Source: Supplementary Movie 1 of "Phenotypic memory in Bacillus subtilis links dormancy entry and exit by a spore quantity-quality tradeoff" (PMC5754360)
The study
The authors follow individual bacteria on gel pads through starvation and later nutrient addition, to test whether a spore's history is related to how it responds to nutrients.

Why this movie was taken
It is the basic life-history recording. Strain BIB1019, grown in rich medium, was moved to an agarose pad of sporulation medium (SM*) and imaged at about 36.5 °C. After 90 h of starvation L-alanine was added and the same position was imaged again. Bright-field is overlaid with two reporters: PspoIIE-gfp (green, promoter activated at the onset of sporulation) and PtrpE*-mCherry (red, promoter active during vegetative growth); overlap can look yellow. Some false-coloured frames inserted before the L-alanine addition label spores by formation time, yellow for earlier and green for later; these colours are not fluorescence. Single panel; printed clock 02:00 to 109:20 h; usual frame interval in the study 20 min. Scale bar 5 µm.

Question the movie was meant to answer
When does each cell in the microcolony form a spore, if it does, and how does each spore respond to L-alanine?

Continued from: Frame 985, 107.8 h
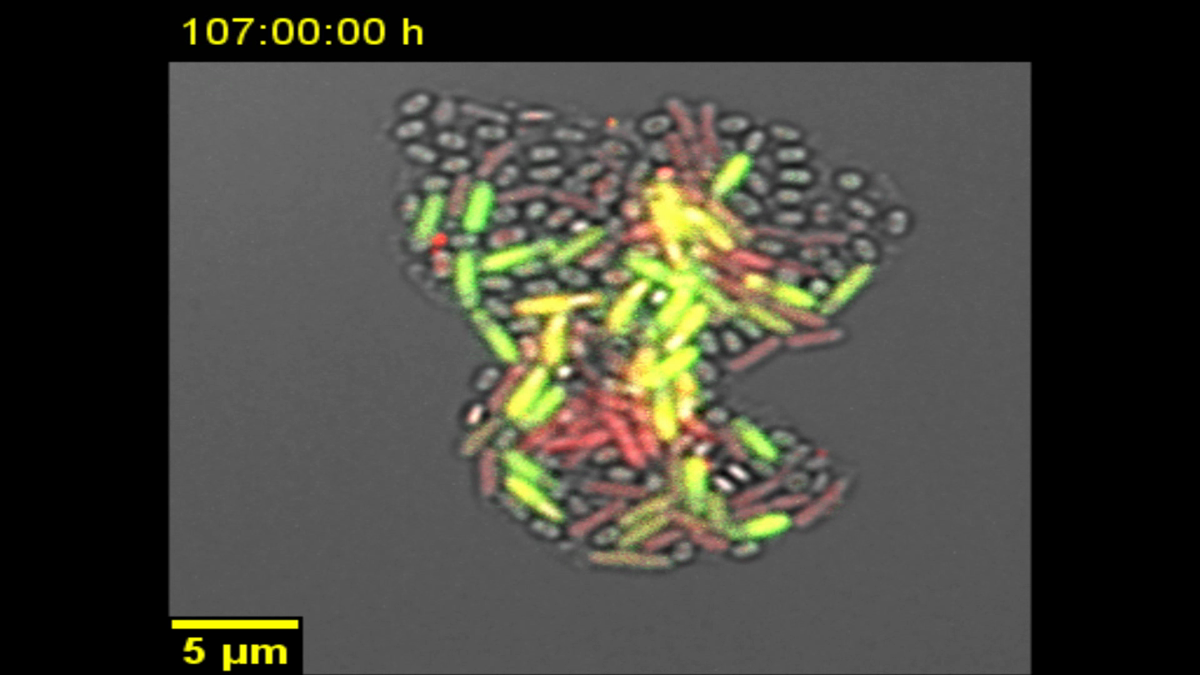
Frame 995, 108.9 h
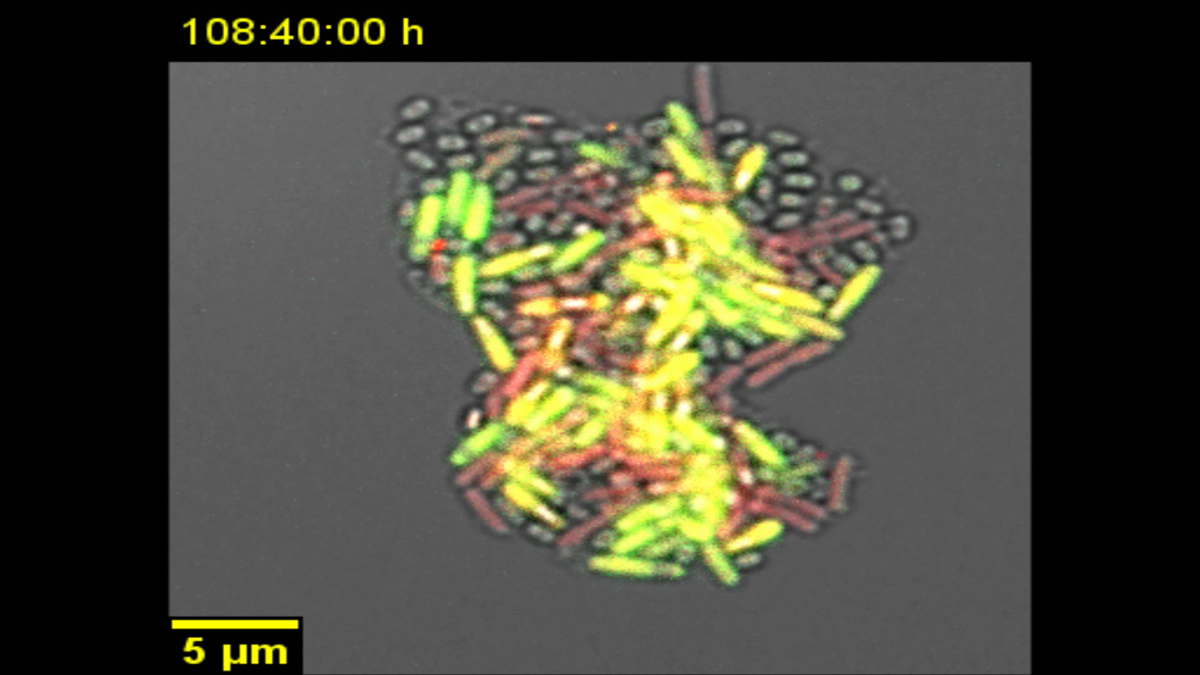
The revived minority is now completing a second life cycle: its first members are building spores while later ones are still committing. In the waist, whitish ends in GFP-positive cells sharpen from 107:20 into refractile bodies enclosed by reporter-filled cytoplasm, firming up the forespores I found uncertain. They were probably already engulfed and are now dehydrating. In an end-to-end pair at the waist's outer side, the mother-cell cytoplasm becomes more mCherry-dominant as the forespores brighten, probably because PspoIIE-gfp output is falling.

PspoIIE-gfp meanwhile rises in or among the mCherry-bright cluster below the waist from 107:40, and in rods at the upper and lower edges. High mCherry there may therefore have marked slowing cells about to switch, although overlap still blurs single cells.

Some mCherry-only rods keep growing, and one pushes past the upper edge. Most germinated ovals still do not elongate. A few old spores remain refractile; near the lower concave edge, growing neighbours displace them without visible germination.

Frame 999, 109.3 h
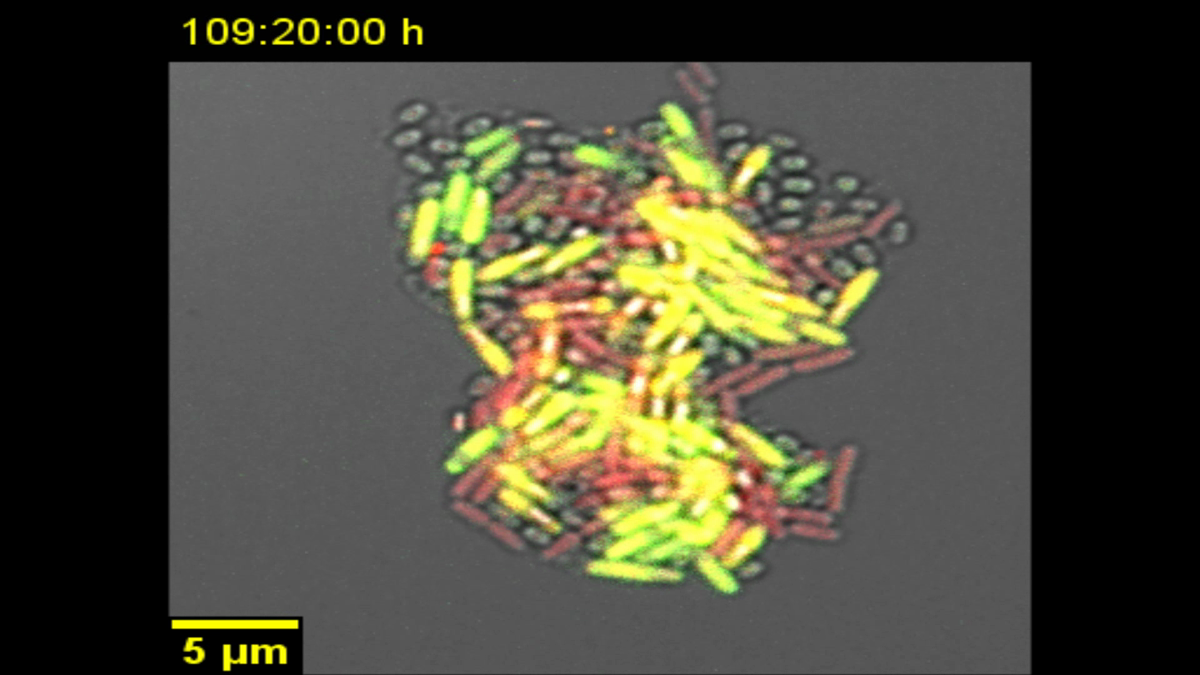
The revived lineage is still splitting between spore building and growth when the recording ends. Two neighbouring rods beside the GFP-positive group on the upper lobe's outer flank go from dim, mostly mCherry to strongly PspoIIE-gfp-positive within 40 minutes, and a pair at the lower lobe's tip brightens similarly, so Spo0A~P is probably still crossing threshold in small, perhaps sister, groups.

Earlier committers advance: in the waist more refractile forespores stand out inside mother cells, several of which turn more mCherry-dominant, and two GFP-positive rods in the upper lobe develop whitish ends. No new spore is clearly released, so this second cycle remains unfinished.

mCherry-only rods still grow along the concave edge, and one beyond the upper edge resolves into two offset cells, consistent with division and sliding apart. Most germinated ovals remain unelongated. L-alanine thus awakened nearly all spores, but only a mainly early-formed few apparently founded this generation; the movie shows that link without proving its cause.

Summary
Starvation acts through Spo0A to make *B. subtilis* cells build dormant spores, and L-alanine can reverse dormancy. Two vegetative sister cells grew into about a hundred cells by 10:20. PspoIIE-gfp came on in some from 07:20, and about 35 forespores were refractile by 17:20. Other cells kept dividing, then joined a second wave from 18:40. Its forespores became refractile from about 25:00, studded both lobes by 38:00, and mother cells emptied by about 60:00, probably through programmed lysis, leaving about a hundred spores. Some GFP-positive cells died without a visible spore. A PtrpE*-mCherry-only minority never sporulated; it grew slowly, then died or faded from about 58:00 to the end of starvation.

Spores stayed refractile until L-alanine was added after 90:40. About 22 of 35 early spores, but only eight to ten of 65 late ones, had germinated by 92:00; about 87 of the 100 had by 94:20. PtrpE*-mCherry then rose clearly in about 14 spores, all early, and rods appeared from 98:40. Descendants activated PspoIIE-gfp from about 103:00 and held refractile forespores by 107:20, but none was clearly released by 109:20.

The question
The movie answers it largely, for one colony. Spore timing is clear as two waves: the number of refractile bodies holds at about 35 from 17:20 to 21:20, then climbs to about 100 by 52:20, and 35 is also the number labelled early at 90:40. The mCherry-only cells at 66:40 show that some never sporulate. Exact times for every cell need tracking.

The response separates into two steps. Early spores germinated sooner (92:00), yet most late ones followed by 94:20. Outgrowth was rare and confined to early spores: all eight circled spores (83.7 h on the label clock) raised mCherry by 98:40, and seven had elongated by 105:20. Crowding by 109:20 hides individual parentage. One colony links early formation to better revival but cannot separate it from lineage, position or resting time. In related experiments early spores revived better whatever their age (PMC7784978).

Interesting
1. Spore-less GFP-positive cells often shortened, became mCherry-dominant and vanished within about 80 minutes to 2.5 h (36:40–43:20). In one, GFP fell by a third within 20 minutes while mCherry held; two hours later mCherry was lost first. Internal acidification may quench GFP before the envelope fails. The sequence is clear, the mechanism a guess. A ratiometric pH sensor with propidium iodide, and autolysin mutants, would test it.

2. Four neighbouring waist spores, formed as a row in the first wave, were all circled and all raised mCherry, but fared differently: two founded dividing rods, one was still a short rod at 105:20, and one left its coat and stalled. Other early spores raised mCherry without elongating. Passing germination and restarting expression may therefore not suffice without enough stored enzyme or energy. I am confident of the outcomes, less of the cause. Tagged alanine dehydrogenase, and lineage trees comparing siblings with unrelated spores of equal age, would test it.

3. The mCherry-only survivors outlasted the mother cells but showed no clear regrowth after L-alanine, whereas some spores revived. Non-sporulating cells may gain briefly from lysed neighbours yet pay in long-term survival. I am fairly sure of the decline, unsure they were dead. Viability dyes and nutrient addition at 50, 65 and 90 h would test when they lose the ability to recover.

